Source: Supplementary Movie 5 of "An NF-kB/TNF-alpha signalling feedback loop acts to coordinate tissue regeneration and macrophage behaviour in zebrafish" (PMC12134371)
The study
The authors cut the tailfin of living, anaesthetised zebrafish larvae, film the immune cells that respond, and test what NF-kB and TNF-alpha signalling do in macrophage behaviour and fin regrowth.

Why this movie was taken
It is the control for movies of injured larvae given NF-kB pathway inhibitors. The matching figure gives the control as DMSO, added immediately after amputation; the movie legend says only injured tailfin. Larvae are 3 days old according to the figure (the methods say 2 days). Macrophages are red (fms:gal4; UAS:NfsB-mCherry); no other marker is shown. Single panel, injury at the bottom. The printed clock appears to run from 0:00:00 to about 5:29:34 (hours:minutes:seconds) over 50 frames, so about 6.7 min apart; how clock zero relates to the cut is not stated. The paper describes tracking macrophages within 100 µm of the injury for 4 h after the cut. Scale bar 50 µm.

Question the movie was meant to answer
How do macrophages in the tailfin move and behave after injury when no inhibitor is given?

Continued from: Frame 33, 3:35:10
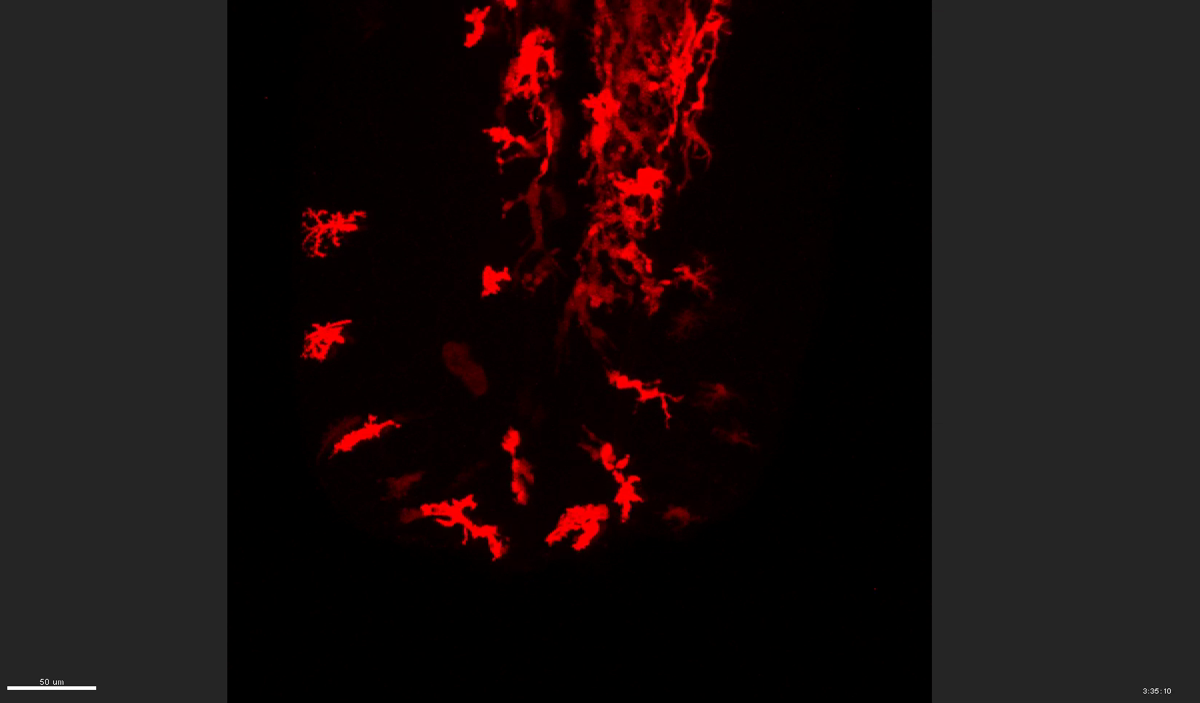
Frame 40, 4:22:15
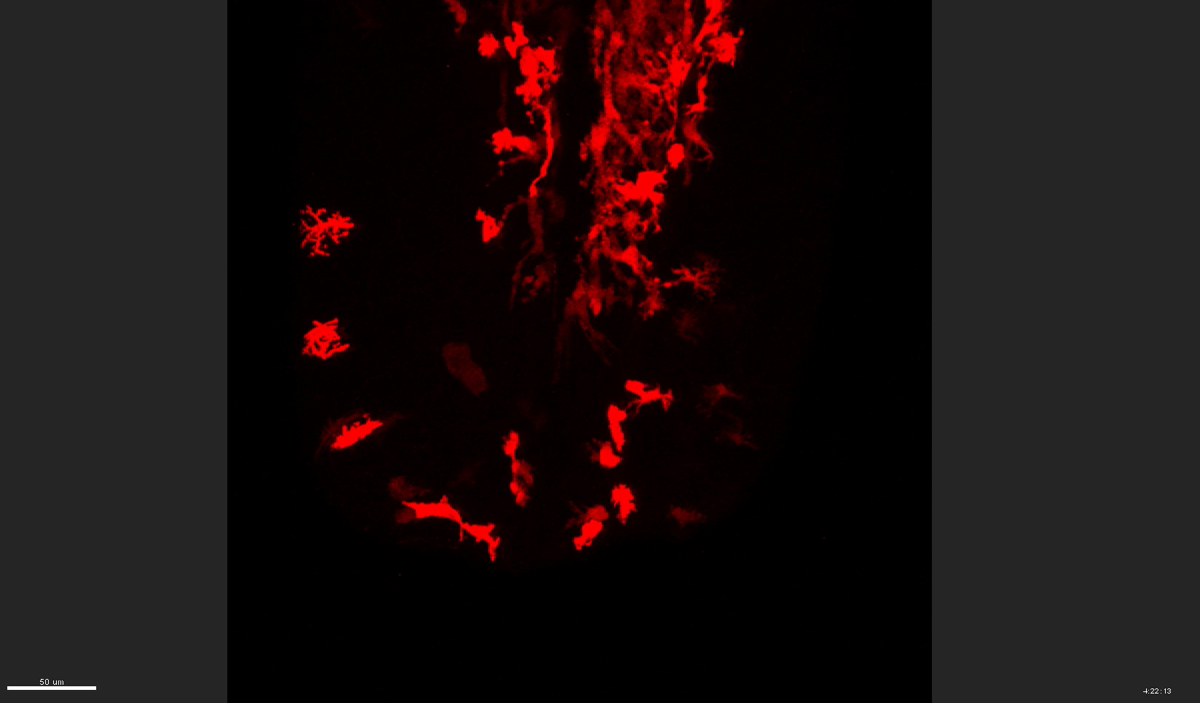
Macrophages keep dispersing from the wound edge, so retention there looks temporary. The remaining marginal mass loosens: one macrophage reaches the stationary cell just inside, overlaps it, then stretches past and detaches. It meets the formerly elongated cell, roughly 40 µm deeper than the stationary one, then slips partway back. Moving from cell to cell away from the cut repeats the earlier inward route in reverse. A shared fin track or contact cues probably guide movement both ways, rather than a steady wound attractant. Two separate macrophages are left near the margin, supporting my count of three in the mass, although overlap hides which one left.

The neighbouring pair splits, rejoins and elongates along the edge, joined by a thin bridge.

Farther in, the macrophage that was approaching stretches, then retreats about 30 µm to the axial network, so its approach was not sustained recruitment. Several others now patrol one side of the axis, about 190 to 290 µm from the cut, where only a couple did at clock zero. Macrophages are therefore gathering behind the wound, not at its edge. Across the axis, another macrophage stretches out, then rounds up.

The deeper cell withdraws its cut-facing branch, and a branched fin-fold cell re-spreads its processes; both stay anchored.

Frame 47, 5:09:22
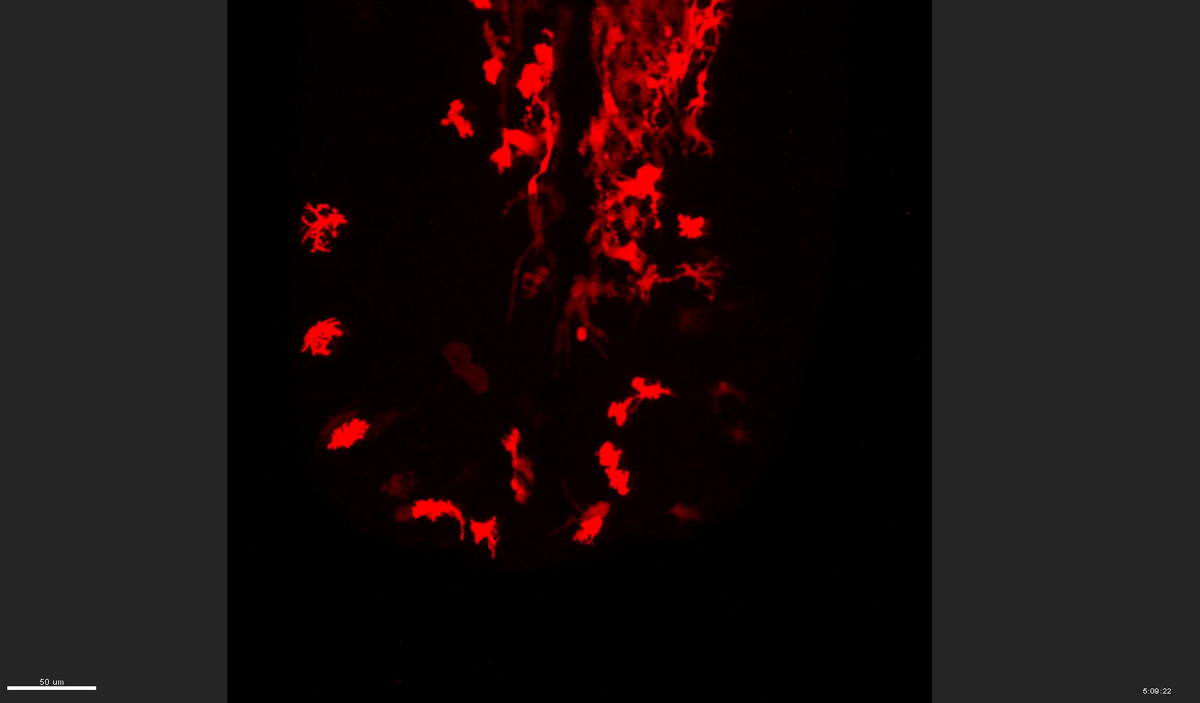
Macrophages continue to leave the wound edge, so the margin thins without a matching arrival. One of the two cells left from the marginal mass crawls about 15 µm inward and joins the stationary cell just inside the edge. The earlier leaver loses contact with that stationary cell and settles against the deeper, formerly elongated cell, joined by a thin process. Repeated use of one route supports contact or track guidance. The neighbouring marginal pair parts, each cell staying at the edge.

Farther in, the probable daughter cell stretches, then retreats another 40 µm or so to join a cell beside the axial network, where about four motile macrophages now patrol. One of them lingers in the lateral fold. Across the axis, the one that had rounded up migrates about 40 µm toward the cut, over half of it in one 13-minute burst, but stops nearly 190 µm away: rounding was a pause, not death.

A small round mCherry-positive body appears at the tip of a dim axial branch and persists; it could be a cell fragment, bleb or retracted process. The stretched fin-fold cell shortens without migrating.

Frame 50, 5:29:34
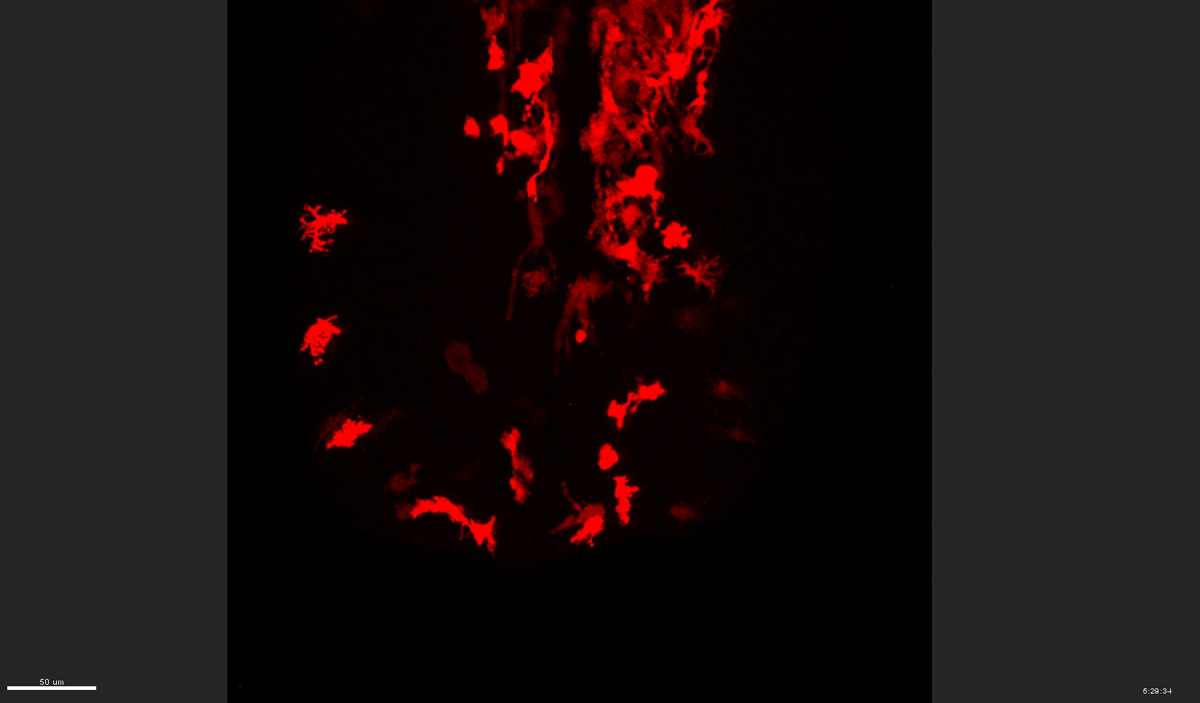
Macrophages at the wound edge are still regrouping, with no net exodus in these 20 minutes. The neighbouring pair rejoins within one frame interval: the arched cell contracts against its partner, then re-stretches along the edge while staying attached, so their parting was brief. The macrophage that had joined the stationary cell just inside the edge detaches and moves 10 to 15 µm back toward the cut, leaving a compact cell behind. This two-way traffic fits track or contact guidance better than steady repulsion. The earlier leaver stays tethered to the deeper cell, briefly extending a branch toward the cut.

Farther in, the lateral-fold macrophage touches the axial group, withdraws, then rounds up beside it. The one across the axis drifts about 10 µm toward the network. The small round body persists in place, its origin unresolved.

About as many bright cells lie within 100 µm of the cut as at clock zero, while more now gather beside the axis. In a similar assay, macrophages already within 200 µm of a tail wound moved more slowly and less directly than distant ones (PMC7917198), which fits this local searching, pausing and touching. Recruitment before filming remains possible, and NF-kB's role needs the inhibitor movies.

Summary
After tailfin cutting, macrophages normally crawl to the wound, clear debris and help balance inflammation with regrowth. Here about ten mCherry-positive cells already lay within roughly 100 µm of the cut at 0:00:00, including stationary cells that may not all be macrophages. Motile macrophages alternated fast runs (commonly up to about 6 µm/min, one apparent reversal near 8) with pauses and reshaping, in mixed directions. One apparently approached between 1:13:52 and 1:54:09, and by 2:21:07 probably three had packed into one mass at the margin. Bright area within about 35 µm of the edge peaked near 2:40 to 3:00, some 40% above the first two hours, then fell back as the group dispersed inward, with partial returns by 5:29:34. A neighbouring pair separated and rejoined repeatedly. Farther in, one macrophage rounded, became two-lobed and split evenly by 2:00:55, probably a division. Numbers within 100 µm of the cut ended about where they began, but motile macrophages beside the axis, 190 to 290 µm away, rose from about two to four. Lateral branched cells stayed anchored, while one elongated cell near the midline crept about 45 µm toward the cut.

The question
Partly answered. Without inhibitor, macrophages near the injury stay motile and change shape, moving in bursts, pausing and making reversible contacts rather than streaming toward the cut. The approach (1:13:52 to 2:21:07) and the departures (3:35:10 to 5:09:22) show traffic in both directions, with a transient gathering at the edge and a later one behind it. Early recruitment may precede filming, since clock zero is not tied to the cut. The study's uninjured movie also shows macrophages wandering through the fin fold, so wandering alone is not evidence of injury. This is one larva; overlap and 6.7-minute intervals blur some identities, and neither NF-kB activity, TNF-alpha nor phagocytosis is reported. NF-kB's role requires the inhibitor movies.

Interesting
1. Macrophages moved inward and outward past the same two slow cells (1:54:09 to 5:29:34). A fin-fold track, perhaps collagen fibres or mesenchymal cells, or contact with those cells could guide them. Moderately sure of the route, unsure of the cause. Test: image collagen and mesenchyme alongside, then ablate one of these cells.

2. A macrophage rounded to a smooth oval (1:40:42 to 1:47:26), then gave two similar cells by 2:00:55. Division is likely, but a dimmer companion could have lain underneath. Moderately sure. Test: add a nuclear marker to macrophages and count divisions in injured and uninjured fins.

3. Two marginal neighbours touched, parted and rejoined from 0:46:58 to the end. Adhesion, contact signalling or shared debris could hold them nearby, though chance meetings in a crowded edge are possible. Sure of repeated apparent contact, unsure of its function. Test: label macrophage membranes in different colours and compare contact times with simulated random movement.

4. The elongated cell crept about 45 µm toward the cut, about 32 µm of it by 1:54:09, while a nearby dim cell beside the axis shifted some 20 µm and lateral branched cells hardly moved. Tissue near the midline may slide distally and the cell may also crawl; fin-fold mesenchymal cells migrate toward such cuts (PMC3527495). Similar stretched and branched cells hold still in the study's uninjured movie, so those are not made by injury. Sure of the shift, unsure of cell identities. Test: add mpeg1, xanthophore and mesenchyme reporters.

